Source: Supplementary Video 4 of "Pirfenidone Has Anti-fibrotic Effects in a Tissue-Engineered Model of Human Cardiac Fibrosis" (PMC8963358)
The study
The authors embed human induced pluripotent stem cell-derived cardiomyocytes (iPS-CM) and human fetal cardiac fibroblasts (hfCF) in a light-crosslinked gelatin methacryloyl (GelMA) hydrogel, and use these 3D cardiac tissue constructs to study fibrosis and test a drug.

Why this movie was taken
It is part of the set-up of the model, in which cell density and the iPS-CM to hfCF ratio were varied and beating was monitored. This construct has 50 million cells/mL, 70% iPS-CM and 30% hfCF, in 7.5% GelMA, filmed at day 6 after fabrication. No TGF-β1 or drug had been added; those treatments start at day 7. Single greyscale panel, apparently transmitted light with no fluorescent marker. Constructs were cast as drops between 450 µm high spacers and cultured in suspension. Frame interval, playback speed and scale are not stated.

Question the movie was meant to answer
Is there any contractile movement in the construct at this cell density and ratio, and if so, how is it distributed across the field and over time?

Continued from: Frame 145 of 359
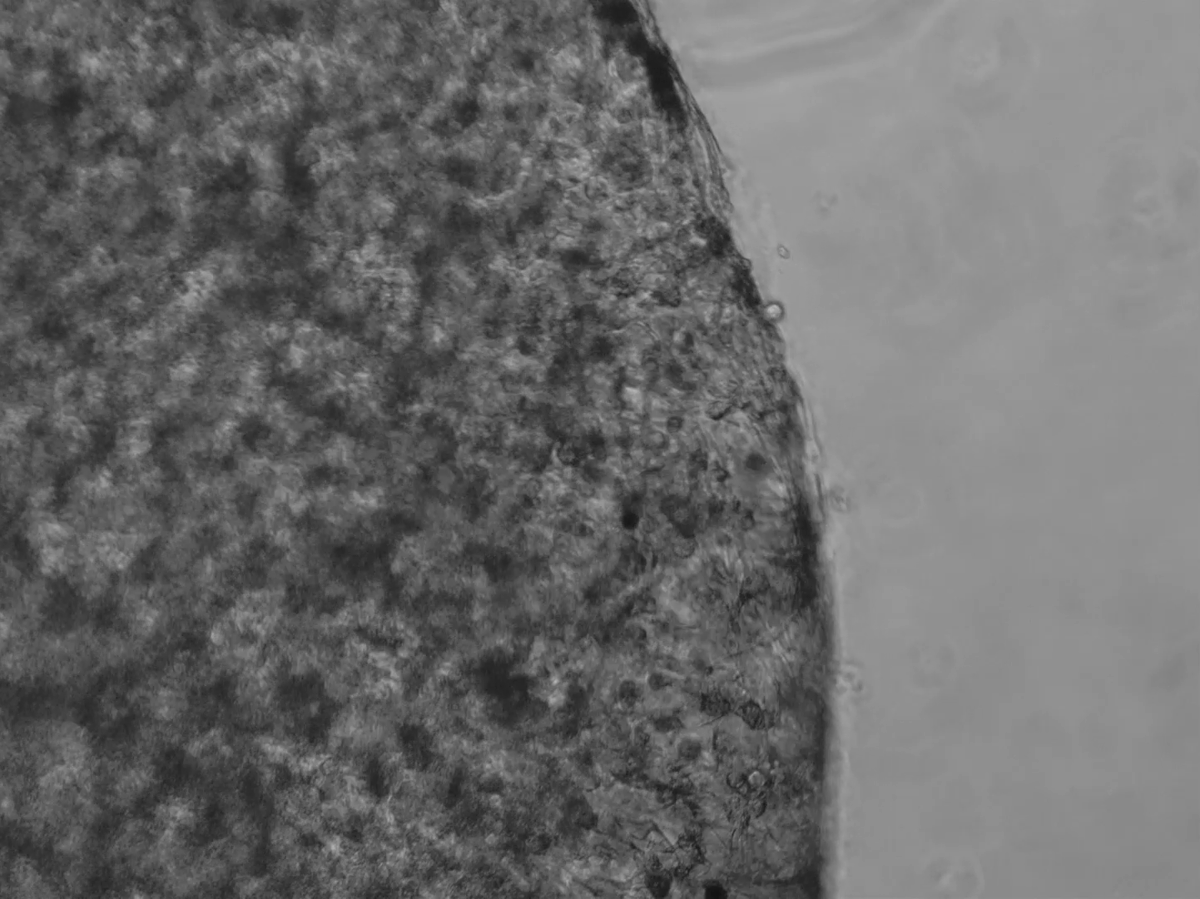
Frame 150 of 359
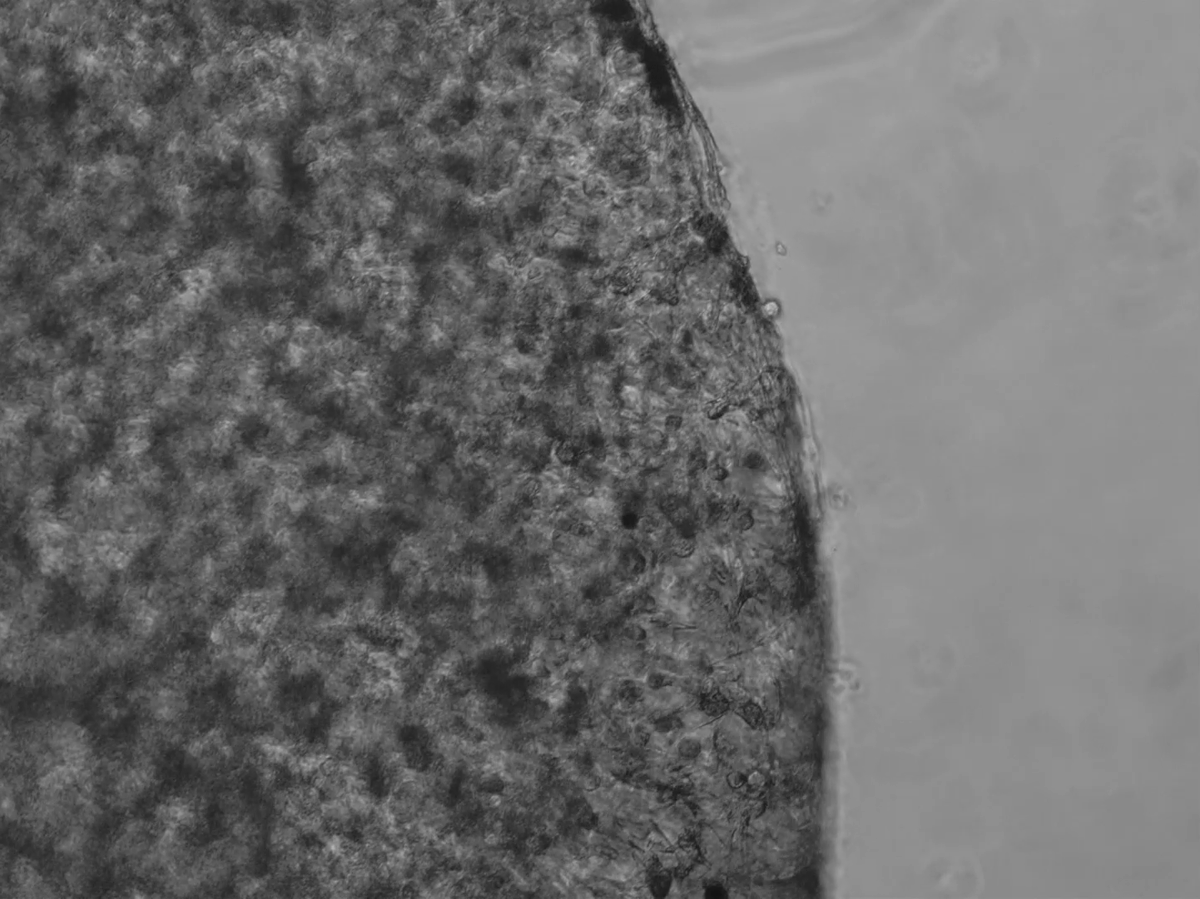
The construct is settling at the end of its sixth inward stroke, and the last of the return is in the upper part of the field while the lower tissue has nearly stopped. The attached round cell moves slightly farther inward and toward the upper rim by frame 148, then holds. The upper rim and the deep tissue at the same level move almost as much, whereas the lower rim shifts only a little and the dark marginal cell and deep lower tissue stay almost still. Depth therefore does not decide which tissue stops first; the upper field simply runs later, as in earlier beats. Slow recoil of GelMA with relaxing cardiomyocytes would produce this taper; late shortening against growing resistance remains possible.

A small particle just outside the rim shifts with it while the more distant dish background stays put, so it is probably tethered to the surface or dragged by nearby medium.

Elongated marginal cells and fine processes sharpen as the motion dies away. Loss of motion blur probably accounts for some of this, and the edge may also still be settling into focus.

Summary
Day-6 iPS-cardiomyocytes sharing a GelMA gel with fetal fibroblasts appear to work as one spontaneously beating tissue. Pacemaker-like cells probably depolarize, calcium triggers sarcomere shortening, and gap junctions, cell contacts and gel spread excitation and force. None of these steps is labelled here. The construct completed six out-and-in cycles by frame 150, with peaks near frames 11, 34, 61, 85, 111 and 138, and continued to the end of the file: 14 peaks, on average 25.6 frames apart. Each outward stroke began gently after a short inward hold; the return was somewhat faster, then tapered. The whole visible field moved outward and along the margin, away from the upper rim. The deep interior and the dark marginal cell moved about three-quarters as far as the lower rim, so only the outer marginal band visibly widened and narrowed, by a few percent. At matching points of the beat (frames 1 and 179) the tissue lay in the same place, so deformation was essentially elastic with no visible compaction. Inward was probably the resting position, but the active direction remains unresolved.

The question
Yes, the construct moves rhythmically, and cardiomyocyte contraction is much the best explanation: frames 7–34 first show reversal and repetition, and frames 58–145 show regularity, which persists to the last frames. Drift would not keep returning against a still background. The visible field follows one rhythm, with no independently beating region. Amplitude is nearly uniform through the interior and larger at the lower rim. Upper tissue runs later than lower tissue, but the delay depends on height in the image and hardly on distance from the rim, and over the full height it is about one camera image. Row-by-row readout probably explains most of it, so it should not be read as a conduction wave. The answer is clear for presence and timing, but partial for where force is made, because displacement cannot separate contracting cells from passively carried ones. Each camera image lasts three or four frames, so fine timing is lost, and rate and amplitude in real units are unavailable.

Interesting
1. The interior travels as a nearly rigid block, changing length by under about 0.3% at the outward peak, much less than the margin. The shortening that drives it may lie outside this view, act through the thickness, or rock the whole construct. The block motion is fairly certain, its source is a guess. Filming the whole construct with calcium imaging would locate it.

2. Each beat moves the margin through the focal plane: the same cells come into view at every outward peak and disappear in every hold. The margin may be pushed or tilted outward by shortening elsewhere. The focal shift is fairly certain, but my confidence in the direction of the active stroke is moderate to low, because elastic recoil could look the same. Simultaneous calcium and volumetric imaging would show which stroke follows the calcium rise, and blebbistatin would reveal the relaxed position.

3. Elongated cells lie along the free rim, clear at frames 98 and 150. They may be fibroblasts aligned by boundary tension, forming a skin that shapes the beat. The alignment is fairly clear, but their identity is a guess. Vimentin and troponin T staining, with beating and non-beating constructs compared, would test this.

